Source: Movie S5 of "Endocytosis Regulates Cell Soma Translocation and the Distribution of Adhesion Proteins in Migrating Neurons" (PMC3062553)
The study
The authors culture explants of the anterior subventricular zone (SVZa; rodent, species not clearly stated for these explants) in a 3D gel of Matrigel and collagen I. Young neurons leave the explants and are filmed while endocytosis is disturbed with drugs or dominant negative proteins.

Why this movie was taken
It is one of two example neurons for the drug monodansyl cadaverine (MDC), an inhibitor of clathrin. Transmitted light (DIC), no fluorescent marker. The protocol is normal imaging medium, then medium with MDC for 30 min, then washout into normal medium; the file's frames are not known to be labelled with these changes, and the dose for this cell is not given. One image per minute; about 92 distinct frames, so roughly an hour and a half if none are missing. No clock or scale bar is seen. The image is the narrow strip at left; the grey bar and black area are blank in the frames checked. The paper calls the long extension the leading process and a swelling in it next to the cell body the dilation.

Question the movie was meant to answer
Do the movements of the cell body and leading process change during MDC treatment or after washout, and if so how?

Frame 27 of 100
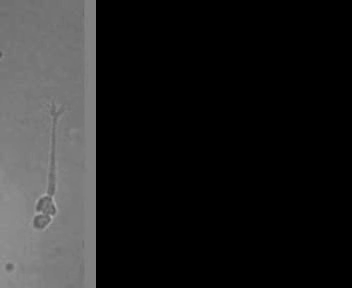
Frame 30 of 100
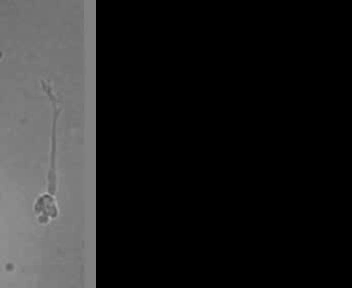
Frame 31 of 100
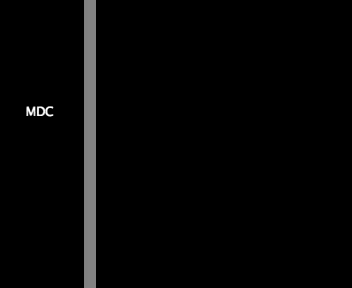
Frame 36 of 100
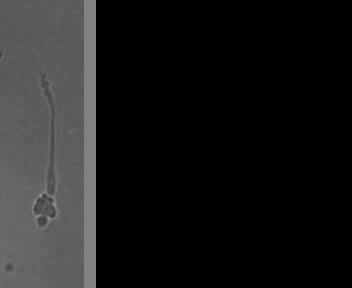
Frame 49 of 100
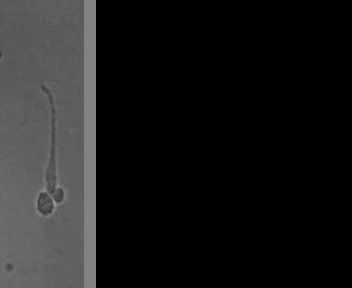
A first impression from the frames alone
The fork site becomes a fixed bend, and in washout the broad column ends at it. Seen: the growth cone forks in frames 27-30 and one branch continues at an angle. The resulting bend stays at nearly the same place in the gel through MDC and washout, while the cell body approaches from behind and the tip changes ahead. In washout (71-100) the broad column at the process base reaches forward about as far as this bend, and the process is slender beyond it. In frames 71-74 the segment just behind the bend is wavy, as if slack or compressed. Inference: an old steering decision may leave a long-lived anchor or local constriction that holds the shaft and limits forward spread of cytoplasm, microtubules or organelles. This could help explain why no compact dilation forms and no fourth jump follows, independently of the drug. The notes do not connect the fork, the bend and the column.

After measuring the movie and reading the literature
Neuron keeps a bend; no barrier shown
A crawling young neuron kept a bend near where its tip had forked for about an hour, with its thickened base ending just behind it; in one other neuron the cell body clearly passed a similar bend, so a permanent barrier is unlikely, while a delaying effect remains untested.

The causal test this idea needs, bent against straight untreated neurons with labelled adhesions or laser release, cannot be run on these movies. What follows is one cell, with two other bent cells for comparison.

A neuron migrating in gel extends a long leading process, and its cell body later jumps forward along it. The first reader proposed that a fork-site bend anchors the process, stops the broad base and delays the next jump.

The sighting is largely real. The growth cone forks near y 112 in frames 27-30 and a bend of about 20 degrees stays at that height through drug and washout, while a gel dot is still to 0.2 px. After washout the shaft behind the bend is 10.6 px wide instead of 7.5. Its front lies at y 122.7 +/- 2.6 in 30 of 30 washout frames.

Corrections: the column ends 5-10 px behind the strongest turn. The apex moves about 5 px sideways across the first medium change and 2 px across the second, and the angle weakens when the tip retracts. The column is already wide in the first washout frame, so its formation was not filmed. The wave persists to frames 92-100. The shaft ahead widens slightly at first (9.0 px in frames 71-77, then 7.9).

Does the bend act as a barrier? In S2 the cell body clearly passes a lasting bend; in S3 the dilation passes and the soma is at or just past the bend at the end. So passage is 1 of 2 clear, 1 of 2 partial. Against my reading, both cells first paused with soma or thick part near the bend, for roughly 70-90 frames. These pauses include drug treatment, and the nearly straight S4 cell also waited (1 of 1). A permanent barrier is unlikely; a delay is untested.

The missing fourth jump needs no special cause: the paper's mean first interval after MDC washout is about 47 minutes, and 30 washout minutes are filmed.

The simplest account is that the shaft keeps roughly the path its growth cone took; this cell bends again at its next turn. The broad, folded base is probably an elongated dilation disturbed by medium exchange or drug removal, which cannot be separated. Attachment at the bend is inferred, not seen.

Fig. 4B shows bend and base unmarked; the passages read do not discuss them. The nearest opened papers describe the dilation cycle and process tension. What is left is a minor, unreported detail in one cell.

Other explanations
1. Bend as anchor or neck that slows, but does not block, forward spread (weakened first reading). For: front held 30 of 30 washout frames behind a neck; thick part or soma pauses near the bend in 2 of 2 other bent cells. Against: nearly straight S4 waits too (1 of 1); the wait here is within the paper's mean; apex slides at medium changes. Not tested without drug. About 15%.
2. Bend as a permanent barrier. Against: passed clearly in S2, partly in S3. Under 10%.
3. Local attachment at the bend with no effect on the jump; the shaft behind it buckled. For: height holds while the tip retracts and regrows; the S-shape starts at the bend. Against: no label; apex moves 2 px with the shaft. About 35%, overlapping with path record.
4. Focus, contrast or compression artefact. For: brightness changes at both cards, heavy compression, small widening ahead of the bend in 71-77. Against: dot contrast 35 then 31, and the shaft behind the bend widens far more and stays wide. Under 10% for the step.
5. Drug removal (membrane or osmotic) rather than mechanical swap as the cause of widening. No medium-swap control; about 25%, not separable.
6. Chance overlap of front and bend: one cell, about 50% as the reason for the coincidence.

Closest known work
Nearest opened: PMC3062553 (source): same cell, with the long wait after washout. Left as new: only an unremarked morphological detail, the column front lying just behind a fork-site bend in 1 cell.
PMC5532600 (passages opened): dilation next to soma, nucleus enters it, cycle repeats; nothing on bends in what I read.
PMC7490296 (passages opened): growth-cone traction and leading-process tension help pull the soma; no bend data seen.
PMC7642122 (passages opened): measures growth-cone splits, swelling distance and nucleokinesis; no link of fork site to swelling stop in the passages seen.
PMC11790904 (abstract opened): process extension raises membrane tension and triggers soma movement; no bends.
That shafts keep the growth cone's path is established knowledge, not a paper I opened. Searches gave no paper on a fork-derived bend limiting the dilation; closed-access work was not covered.

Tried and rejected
- First gel-mark windows missed the dot; replaced. First width tracer crashed; rewritten and checked by overlay. It fails near blebs and above the tip; soma rows for frames 71-80 in a check are unused.
- S2 and S3 widths come from shadowed DIC with a contrast threshold and step up near frame 28, before the drug card, so they partly reflect contrast. I no longer use them as evidence that shaft broadening passes bends; soma passage rests on images and soma position.
- Fork as sufficient cause of a bend: the tip also splits briefly at other times (e.g. frames 14-17, 25, 60-62); these were not counted systematically, so 'forks make bends' is not claimed.
- Soma advance as source of slack: soma front about y 157-159 before washout and 154-155 in frames 90-100; not clearly the cause.

